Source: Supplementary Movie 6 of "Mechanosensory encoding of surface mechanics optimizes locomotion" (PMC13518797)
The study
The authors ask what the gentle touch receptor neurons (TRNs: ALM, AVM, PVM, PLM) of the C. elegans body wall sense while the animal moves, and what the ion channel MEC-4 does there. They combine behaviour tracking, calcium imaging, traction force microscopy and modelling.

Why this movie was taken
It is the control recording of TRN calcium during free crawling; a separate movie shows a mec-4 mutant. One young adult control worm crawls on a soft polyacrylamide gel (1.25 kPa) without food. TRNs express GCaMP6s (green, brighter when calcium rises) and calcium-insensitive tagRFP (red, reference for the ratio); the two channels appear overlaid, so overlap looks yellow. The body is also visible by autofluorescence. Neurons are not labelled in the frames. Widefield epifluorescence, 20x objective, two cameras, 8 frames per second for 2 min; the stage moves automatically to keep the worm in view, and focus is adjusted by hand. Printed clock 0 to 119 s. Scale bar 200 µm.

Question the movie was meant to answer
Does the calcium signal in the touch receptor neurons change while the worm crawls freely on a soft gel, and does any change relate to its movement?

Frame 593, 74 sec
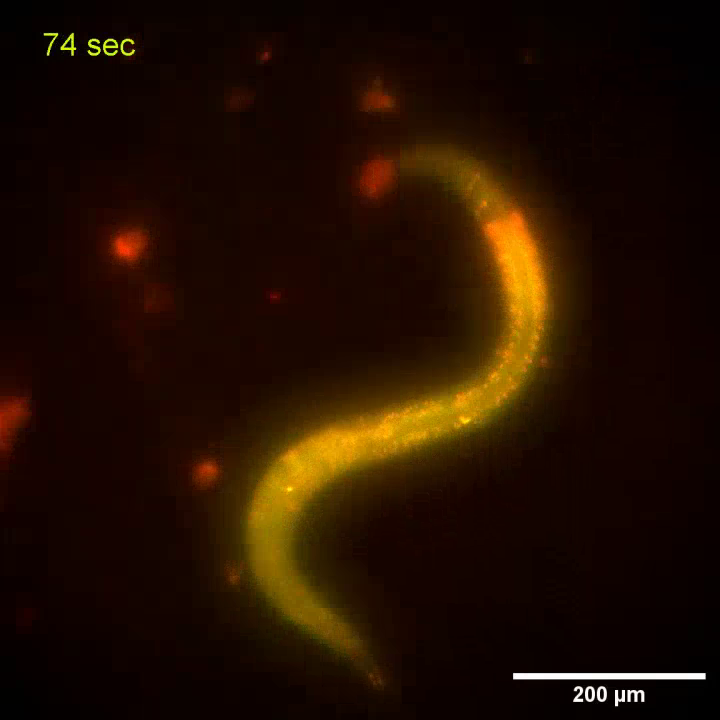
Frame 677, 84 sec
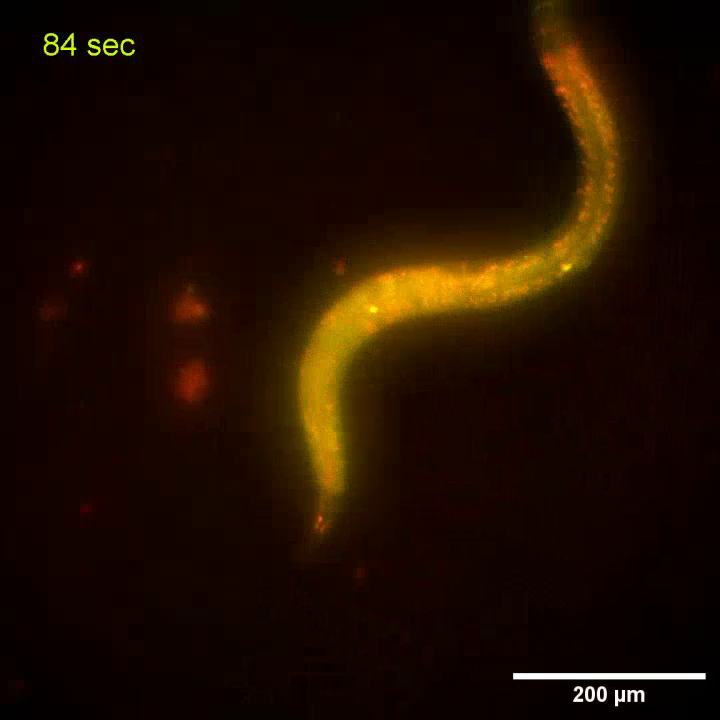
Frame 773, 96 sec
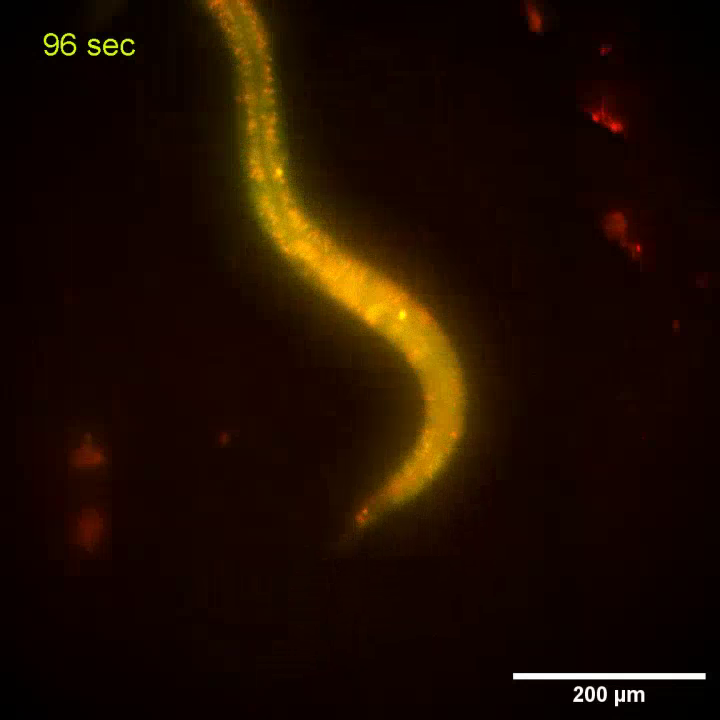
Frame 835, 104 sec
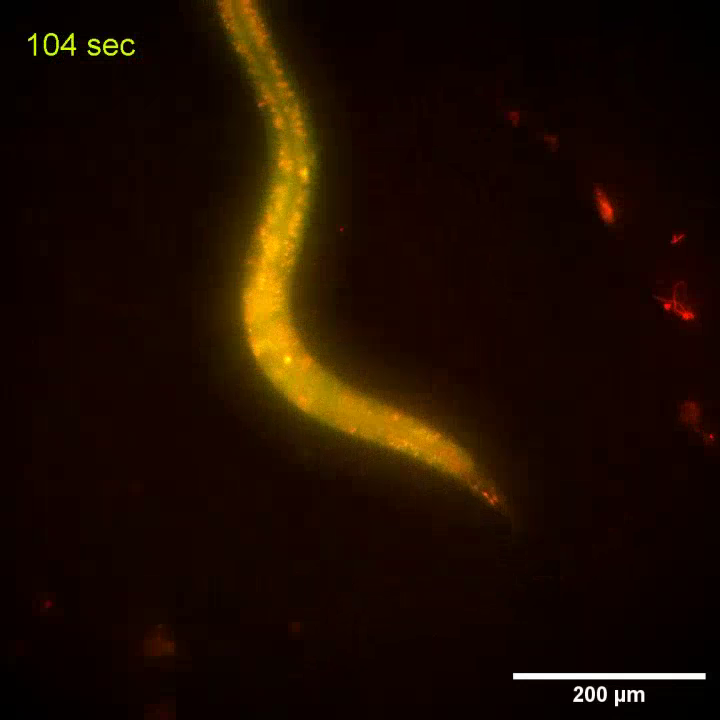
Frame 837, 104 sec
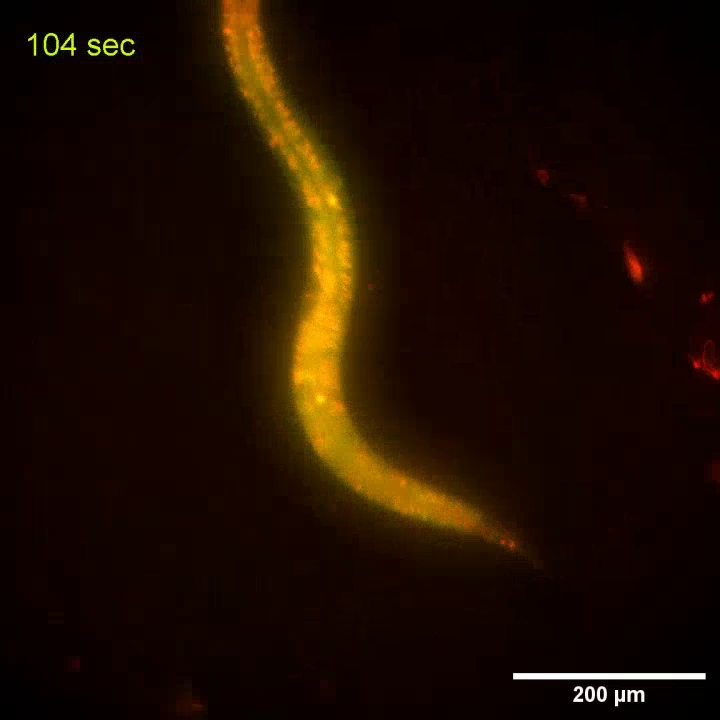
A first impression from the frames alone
PVM calcium appears to rise around the second reversal, stay high through mixed forward and backward movement, and return to low during steady crawling. Seen: the soma is tagRFP-rich at 68-71 s, GCaMP6s-rich and compact at 75-89 s, and tagRFP-rich again by 109-112 s. According to the notes, GCaMP6s at 82-83 s is about half again that of 54-70 s in similar light and with similar tagRFP, which makes focus alone a poor explanation. Inference: the level lasts far longer than one bend and does not depend on direction. It could be slow integration of strain or shear, adaptation after contact, or a neuromodulatory state of reversing and turning, instead of per-bend mechanosensing. PVM is interesting because it is often considered a weak contributor to touch behaviour. Limits: one soma, clipped tagRFP near the view centre, manual focus.

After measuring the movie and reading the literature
Touch neuron may brighten when worm touches itself
In one freely crawling worm, the green calcium signal of one touch neuron (probably PVM) roughly doubled in two steps. Both steps fell at moments when the head touched the body, and the signal then faded over about 20 seconds; whether the touch caused it is untested.

Limits first. This is one soma in one worm. Touch could not be separated from the deep bend that brings the head round, red is clipped near the view centre, and no second control recording exists. Of three head-body contacts, two coincide with a clear step.

The first reader saw the PVM candidate turn from red-rich to green-rich and back. That change is real. The background-subtracted green signal is about 1,900 at 60-72 s, 3,900 at 77-86 s, above 5,400 at 88-89 s and 2,600 by 110 s. The worm also moved from the dim top of the field to the brighter centre, but frames with equal tissue brightness still show a doubling, while tagRFP in dim frames changes by 10-17%. The spot also grows, so focus may add to the size.

The idea of a slow state is less well supported. The rise has two steps. At 74.75-75.25 s the head lies on the body just ahead of the soma, and at about 85.5-87.25 s it slides along the body. A scan of 251 times finds the two largest raw steps at 74.75 s (x1.51) and 87.25 s (x1.47), with tissue brightness unchanged. A backward bout at 99.5-101 s without contact gives no step. Two touches followed by slow decay would produce the plateau.

Several measurements cut against this. A rise of about x1.38 is already present around 73.5 s, before contact. At the first omega turn the signal ramps up before the head arrives, although tracking is poor there. Dividing by tissue brightness alone gives an equally large false step at 68.75 s. A reversal- or velocity-related contribution is therefore open. I put self-touch as the main driver at about 55%; cause, channel dependence and cell identity are inferred.

In the mec-4 movie the matching soma shows no comparable rise in 12 of 14 sampled frames despite self-contacts, but sampling every few seconds could miss brief responses.

The source paper already reports this kind of event: rises after self-inflicted nose-body contact, and PVM traces with reversal-adjacent rises and slow decay in Supplementary Fig. 8b. I also viewed Supplementary Figs 6, 7 and 9; main Fig. 5 could not be opened. A review states that PVM responds to posterior touch (PMC4281349). What is left is the timing of one event, and a question: how much of the PVM-velocity coupling remains when self-contacts are removed.

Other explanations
1. Reversal- or velocity-driven activation, the paper's main reading: about 20% as main driver, more as contributor. For: both steps lie within about 4 s of a backward bout; the 40-49 s ramp and the 73.5 s rise precede contact. Against: no step at 99.5-101 s; forward speed of about 60-95 um/s at 60-69 s with low signal and 77-82 s with high signal.
2. Deep omega-like bending or strain without touch: about 12%. It cannot be separated from contact here. Against: tight head bends at about 92 and 102 s without contact gave no comparable step; a small normalised rise at 90.75 s (x1.18) is noted.
3. Slow integration or a neuromodulatory turning state (first reader): about 5%. For: duration. Against: two steps then decline.
4. Focus or illumination as main cause: about 8%. For: growing spot area, manual focus, clipped red. Against: doubling at matched brightness, little tagRFP change in dim frames, and the elevated signal outlasting contact.

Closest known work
PMC13518797 (opened, the source) is nearest. Same: PVM transients in crawling controls on soft gel, rises after self-contact, reversal-adjacent rises, weaker in mec-4. Left over: timing of this one event relative to two contacts.
PMC4281349 (opened, passages): PVM responds to gentle posterior touch but is not needed for escape; imposed touch, not self-touch.
PMC7010410 (opened, passages): TRN calcium to imposed touch, including PLM, in glued worms; no self-touch in the passages read.
Four searches returned no separate report of PVM self-touch in crawling worms.

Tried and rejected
- Template-matching trackers failed because the body slides along its own outline.
- Green/red ratio near the view centre: red clipped.
- Tissue-normalised steps alone: give a false large step at 68.75 s; raw and tissue must be read together.
- Matching Supplementary Fig. 8b: velocity disagrees.
- ALM epoch values in a check: partly mistracked (early epoch duplicates PVM), not used.
- PVM track before 49 s: unreliable in frames 325-337 and 365-379.

